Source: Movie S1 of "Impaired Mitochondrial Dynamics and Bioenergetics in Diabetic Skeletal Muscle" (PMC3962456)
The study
The authors express a photoactivatable GFP targeted to the mitochondrial matrix (mtPAGFP) in hind-limb muscle of mice by electroporation of plasmid DNA. Seven days later they image the exposed gastrocnemius (white muscle) of the living, anaesthetised animal by confocal microscopy. They also compare mice on normal and high-fat diets.

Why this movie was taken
It belongs to the first, basic description of mitochondria in muscle fibres in vivo, before the diet comparison; the diet of this animal is not stated. A region of interest was irradiated with a 405-nm laser to activate mtPAGFP, then followed by time-lapse. Green is mtPAGFP (488 nm excitation, emission above 505 nm): bright where it has been activated, faint where it has not. Single panel, 43 frames, no printed clock or scale bar. The matching figure compares images after photoactivation and 30 min later; the frame interval of this movie is not stated (another time-lapse in the paper used 30 s).

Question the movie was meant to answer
Does the distribution of photoactivated matrix mtPAGFP in a muscle fibre change over time, and if so, how and where?

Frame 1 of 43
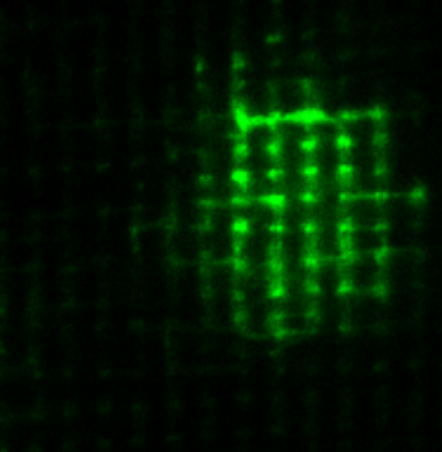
This is a living white-muscle fibre, whose mitochondria are held in a lattice set by the contractile machinery. In fast fibres of adult mice, most mitochondria lie in the I-bands, beside the calcium-release units on either side of the Z-line (PMC4742110), where they supply ATP between the myofibrils. That arrangement fits the regularly spaced transverse rows here, one per sarcomere. The two members of a Z-line pair are rarely resolved, so a row usually reads as one band of spots. Thinner processes run along the fibre axis between myofibrils and join neighbouring rows.

mtPAGFP sits in the matrix, enclosed by the inner membrane, so it can travel only where matrix is continuous, where mitochondria fuse, or with an organelle that moves. The experiment asks whether activated protein stays put or reaches unactivated neighbours.

Photoactivation has already happened: mitochondria across about five sarcomeres are bright, while the same lattice continues faintly around them. Labelling is uneven, strongest in one long axial element at the edge of the patch and in scattered nodes. A few axial processes carry signal one or more sarcomeres beyond the main patch. Matrix protein may have spread along them during activation, but stray 405-nm light could also explain this. One frame cannot show movement or prove that touching mitochondria share a matrix.

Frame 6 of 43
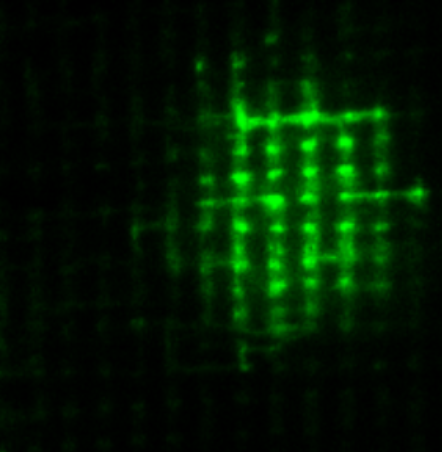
Most of the activated matrix protein stays where it was made. GFP crosses a continuous matrix within seconds in other cells, so the persistent contrast between bright nodes and the faint lattice suggests that many touching mitochondria are separate matrix compartments, or are joined only by narrow or transient connections. The row positions hold too, as expected if myofibrils and Z-lines anchor the organelles.

The clearest exception lies at the patch's lateral edge. By frame 5 a previously faint short element in one I-band row carries mtPAGFP, together with a thin axial process leading to it from the labelled area, and both remain in frame 6. This abrupt filling could be matrix transfer after fusion or opening of a constriction. An already labelled tubule sliding or drifting into the focal plane would look similar, so fusion is not established.

Several axial links between rows fade or reappear from frame to frame. Those slender processes probably shift slightly in depth, so their flicker is not evidence of fusion or fission.

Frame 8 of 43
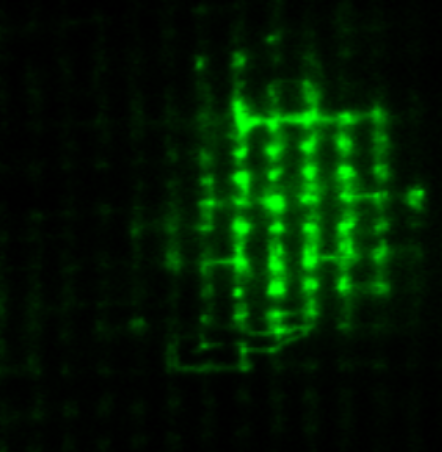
Activated matrix protein now fills a longer stretch of tubule at the patch's lateral edge, the best sign of matrix transfer so far. Beyond the short element that lit up by frame 5, an axial process about two sarcomeres long and the short transverse element at its far end were already faintly visible at their resting level. Both brighten in order through frames 7 and 8, to about three times their frame 6 signal. The stepped path, along the fibre, across an I-band row, then along again, suggests one slender mitochondrion threading between myofibrils and filling through a narrow connection or new fusion pore.

The fibre also sharpens slightly, probably from a small shift in depth, but the activated rows gain only about 6% over these frames. A shift alone therefore explains this filling poorly, although a local tilt of the tubule cannot be excluded. A separate node several rows from the core also brightens, about twofold, with no labelled route to it.

At the patch's axial end, the link to an outlying node fades by frame 8 while the node keeps its mtPAGFP and grows a lower limb across its I-band row. Fission would leave the first change, but so would a thin link slipping out of focus. The core rows stay put and strongly labelled, so any exchange remains local.

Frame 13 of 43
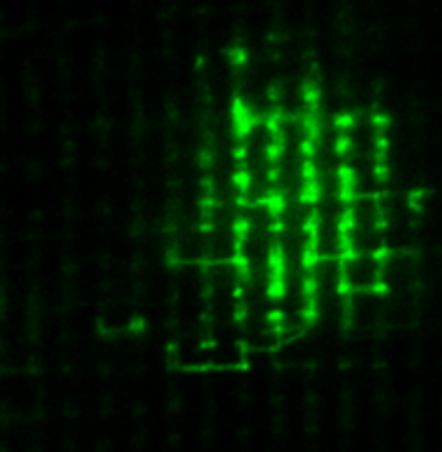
The outlying mitochondrion at the patch's axial end sends out a new thin process. From frame 8 to 12 it is a compact node that curves into a C across its I-band row. By frame 13 a slender extension leaves its upper limb and points along the fibre, away from the core, into unactivated territory. Such a process fits a nanotunnel, a thin matrix-bearing extension that links non-adjacent mitochondria in muscle (PMC6513570). The extension lengthens from the node outward, which favours growth over a whole tubule drifting into focus.

Elsewhere, matrix label keeps entering two elements. The stepped tubule's far limb brightens until about frame 12. The isolated node several rows from the core brightens steadily from frame 8, and its faint axial link and partner in the next row strengthen with it. Neither gain is matched by the core, which changes little, but no labelled route from core to isolated element is visible.

Frame 13 also brings changes at many sites: the long axial mitochondrion at the patch edge loses about a quarter of its signal, and several I-band elements look more continuous. The paper's other movie of this fibre contains six time points between frames 12 and 13, so these changes need not be abrupt or simultaneous. A small depth shift, slow remodelling, or both could produce them.

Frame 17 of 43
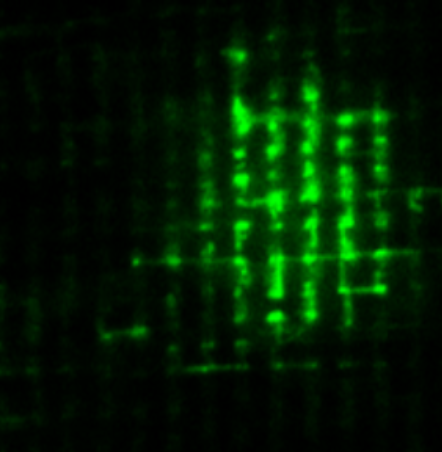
Matrix mtPAGFP extends along the fibre axis at both ends of the patch. The outlying mitochondrion's thin process lengthens from frame 13 and reaches the edge of the field by frame 16. The paper's other movie of this fibre follows it farther and holds eleven time points omitted here between frames 16 and 17. In the first of them, the mitochondrion one I-band row on brightens about fourfold in a single step and becomes joined to the process. Growth, contact and sudden filling in that order make this the best-supported case of fusion through a nanotunnel, the reading the authors' movie title gives. The recipient itself lies outside this field.

On the opposite axial side, label reaches one sarcomere further along another process. It ends at an I-band node in frame 13; a spot in the next row becomes clear in frame 14, then it and its link strengthen through frame 16, while the core dims slightly. That local, stepwise gain favours matrix flow through a fusion pore or narrow neck, though the tubule could also have tilted into the plane.

By frame 17 the stepped tubule has lost its transverse arms and its route to the core, though its axial limb keeps label. Because eleven time points are missing, this loss and the new axial links in the core need not be simultaneous; fission, remodelling or a depth shift could contribute. The core rows keep their label and spacing.

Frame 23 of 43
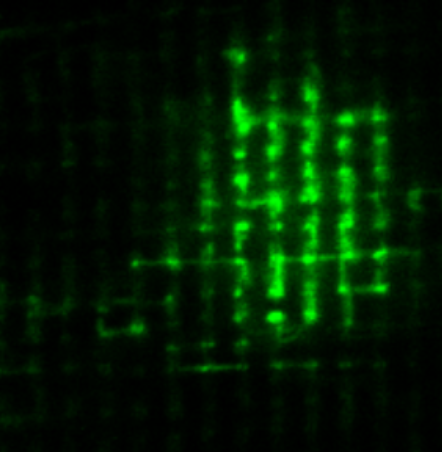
Activated matrix protein may now have reached a larger set of mitochondria on the unactivated side. From frame 18, a thin axial process emerges beside the isolated two-row element, running from a weakly labelled I-band node away from the core. Over about four frames it brightens, and by frames 21 to 23 faint signal continues through nodes in rows several sarcomeres farther out. The isolated element's short transverse arm points toward this process, so the two could share matrix through an I-band branch, but no continuous labelled route is resolved. Matrix flow after fusion would explain the gain, and the distant unactivated lattice stays constant meanwhile. A faint tubule easing into the focal plane remains possible, because the near and far parts brighten almost together instead of one after the other.

At the other end, the outlying mitochondrion keeps its C shape and its thin outward process, so that extension is a lasting structure. Both dim toward frame 23, which could be label passing onward or a slight loss of focus.

The core rows hold their position and most of their label, so the bulk of the matrix remains compartmentalised. The node gained around frames 14 to 16 also persists with its axial link, which makes a passing focal flicker less likely there, though it does not prove fusion.

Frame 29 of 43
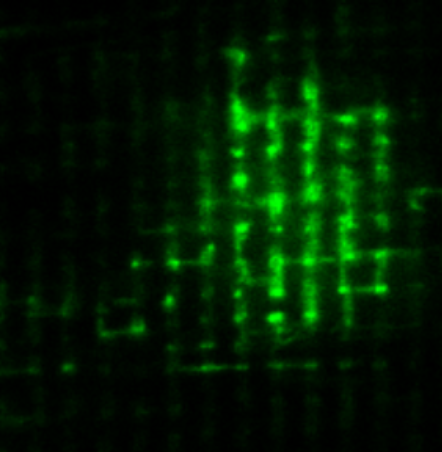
The activated matrix protein still shows no bulk spread, but local connections change in frames 27 to 29. The axial mitochondrion leading to the node gained in frames 14 to 16 loses its link between the core and the next row out, and a second gap opens just before that node, leaving it with a short stub. Fission could cut a tubule this way, isolating matrix that had already received mtPAGFP. Meanwhile a new axial link appears between two core rows and strengthens through frame 29, and an I-band node beside the isolated element brightens by about half.

Four time points between frames 27 and 28 are omitted here but present in the paper's other movie of the fibre. Losses and gains that seem to coincide may therefore have happened separately. The image also blurs in these frames and some core links fade, so a small depth shift probably contributes.

An I-band spot several sarcomeres from the core is new in frame 28 and persists. It lies in line with a faint axial process, but no labelled path fills toward it. Arrival through a thin unresolved connection and entry into the plane are both possible.

The outlying mitochondrion at the opposite end retains its thin outward process, and the fainter outer nodes reported by frame 23 remain, without clear further gain.

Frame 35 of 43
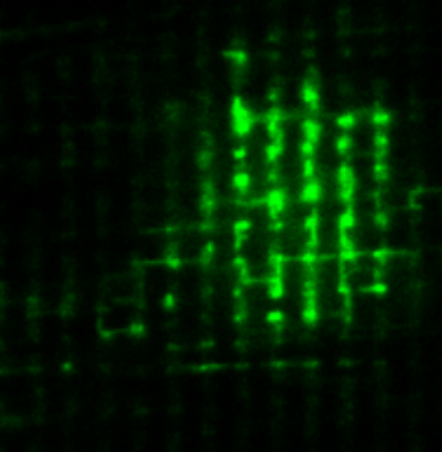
The connections of the axial mitochondrion on the unactivated side diverge. Focus recovers from frame 30, and the link to the node gained in frames 14 to 16 refills by frame 33, so that outer gap was not lasting fission. The inner gap, between this mitochondrion and the core, stays open through frame 35 even with focus restored. Lasting separation there is plausible, though a bend out of the plane would look similar.

In frame 34 the node loses over a third of its signal while a faint transverse arm and a thin axial process beside it gain a similar total amount. Matrix shared through a newly opened neck would do this. A tilt through the focal plane could mimic it, and the isolated two-row element toward which the arm runs does not brighten.

At the opposite axial end, the outlying mitochondrion's lower limb gains a faint link back toward the last core row in frames 33 and 34, a new possible route between them, while its outward process persists.

Within the core, the axial link that appeared by frame 29 strengthens and persists. Another forms between the last two rows in frames 32 and 33, while a parallel link there thins at one node from frame 31 to 34. Link gains and losses at different times suggest slow remodelling of slender connections. Most label remains in place.

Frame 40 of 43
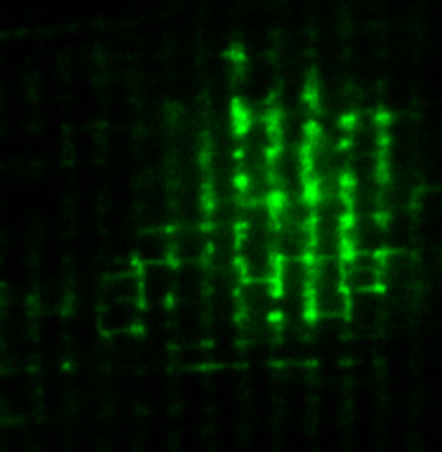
Activated matrix protein probably enters the I-band branch suspected at frame 35. In frames 36 and 37 the transverse arm stays faint. In frame 38 it brightens abruptly, along with the node at its base and a thin axial process running from it one sarcomere outward, and all three hold their signal through frame 40. A fusion pore or narrow neck opening to a fuller compartment would explain this. However, the next labelled node toward the core loses only about a tenth of what the branch gains, so it cannot be the sole donor unless it is refilled. The outlying mitochondrion at the opposite end also brightens somewhat in frame 38, which points to a slight shift in depth. Matrix transfer and a tilt into the focal plane therefore both remain possible. Because the basal node brightens again, its earlier dimming was not lasting dilution.

The new signal stops short of the isolated two-row element, which does not brighten, so the two probably remain separate compartments.

In the core, a further axial link between two rows is clear from frame 36 and persists, adding to those gained earlier. The outlying mitochondrion still shows its thin process and the faint link from its lower limb, but both weaken as the fibre blurs at frame 40, probably a small focus shift. Most label stays put.

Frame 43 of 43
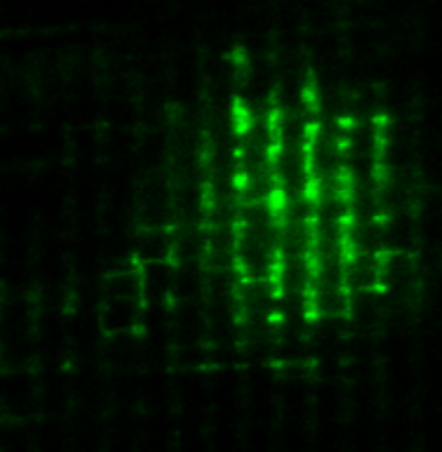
Activated matrix protein stays in the newly labelled I-band branch through the last frame. The node, its transverse arm and the thin axial process leading outward all remain visible, so the brightening at frame 38 was not a one-frame focal flicker. The isolated two-row element beyond the arm still does not brighten, and in fact dims, which suggests that matrix continuity ends before it.

In the core, the long axial tubule dims between rows from frame 41 and is barely traceable by frame 43. The core links gained since frame 28 persist, but several I-band elements change shape, the outlying process fades and the whole image loses sharpness. A small depth change therefore explains these losses better than fission. The gap between the core and the branch's axial mitochondrion, open since about frame 28, never closes.

Over the whole movie, most mtPAGFP remains in the rows where it was activated. Their share of the signal in the field falls only from about 70% to 63%, while signal on the unactivated side rises by about 70% and distant lattice ends close to where it began. Redistribution is local, through slender axial processes and I-band branches, sometimes gradual and sometimes stepwise. This fits anchored mitochondria that exchange matrix at a few sites by thin extensions, fusion or narrow necks. A single optical plane cannot prove every case.

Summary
In this living white-muscle fibre, mitochondria sit in regularly spaced I-band rows linked by slender axial processes. The myofibrils probably anchor them, since the rows keep their spacing throughout. Activated mtPAGFP reports matrix continuity: it can spread only through a shared matrix or travel with a moving organelle. At frame 1 it fills about five rows, with a few processes already reaching beyond. Most label is still in those rows at frame 43, so the matrix is not one freely mixing compartment.

Change is local and occurs on several sides. A stepped tubule at the lateral edge fills in order through frames 5–12, then loses its arms by 17. At one axial end, an outlying mitochondrion extends a thin process by frame 13, which reaches the field's edge by 16. On the opposite axial side, a node gains signal in frames 14–16, and a branch beside it brightens at 38 and persists. Its link to the core is lost around frame 28 and does not return. Core links appear around 28, 33 and 36 and persist.

The paper's nanotunnelling movie shows the same recording and reveals omitted time points: six between frames 12 and 13, eleven between 16 and 17, one between 24 and 25, and four between 27 and 28. Jumps there need not be sudden. Small focus shifts also contribute, including around 27–29 and 40–43. If the 30 s interval quoted elsewhere in the paper applies, the sequence spans about half an hour, but that is a guess.

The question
Yes, the distribution changes, modestly and locally. The activated rows' share of signal in the field falls from about 70% to 63%; signal on the unactivated side rises by about 70%, while distant lattice ends close to where it began. The best evidence for transfer is the outlying mitochondrion. Its process grows outward here, and the other movie shows the mitochondrion in the next row, outside this field, brightening about fourfold in one step once the process reaches it. That order fits nanotunnel-mediated fusion. The stepped tubule is the next best case: it was already visible and rose several-fold in sequence while the core gained about a tenth. The node of frames 14–16 is a further candidate. The branch at frame 38 is weaker, because its likely donor lost too little and focus shifted slightly. A tubule tilting into the plane remains an alternative for these. Bulk spread across the fibre is not seen.

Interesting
1. Spread is slow and patchy here. In isolated fibres from another mouse muscle, mtPAGFP moved about 8 sarcomeres in 18 min (PMC3855744); here only a few routes lengthen by one or two. Muscle type, in vivo conditions or scoring could explain this. Confidence that spread is local is high, for the cause low. Scoring both muscles identically with known intervals and z-stacks would separate these.

2. The core remodels its axial links: three appear at different times and last, while one link to the unactivated side is lost and stays lost after focus recovers. Confidence is moderate that some of this is true remodelling. Only one core row clearly becomes more continuous, by about frame 13, so general mixing within I-bands is not shown. Volumetric imaging with an outer-membrane marker would distinguish new links from tilted ones, and blocking Drp1 would test fission.

3. In the other movie, the recipient mitochondrion later extends its own process farther along the fibre, which shortens again at about the time (frames 32–33 here) the outlying mitochondrion regains a link toward the core. Nanotunnels may probe and retract, with only some contacts ending in fusion. Confidence is moderate for the movements, low for a shared cause. Counting extensions and their outcomes, with and without Mfn1/Mfn2 or Opa1, would test this.

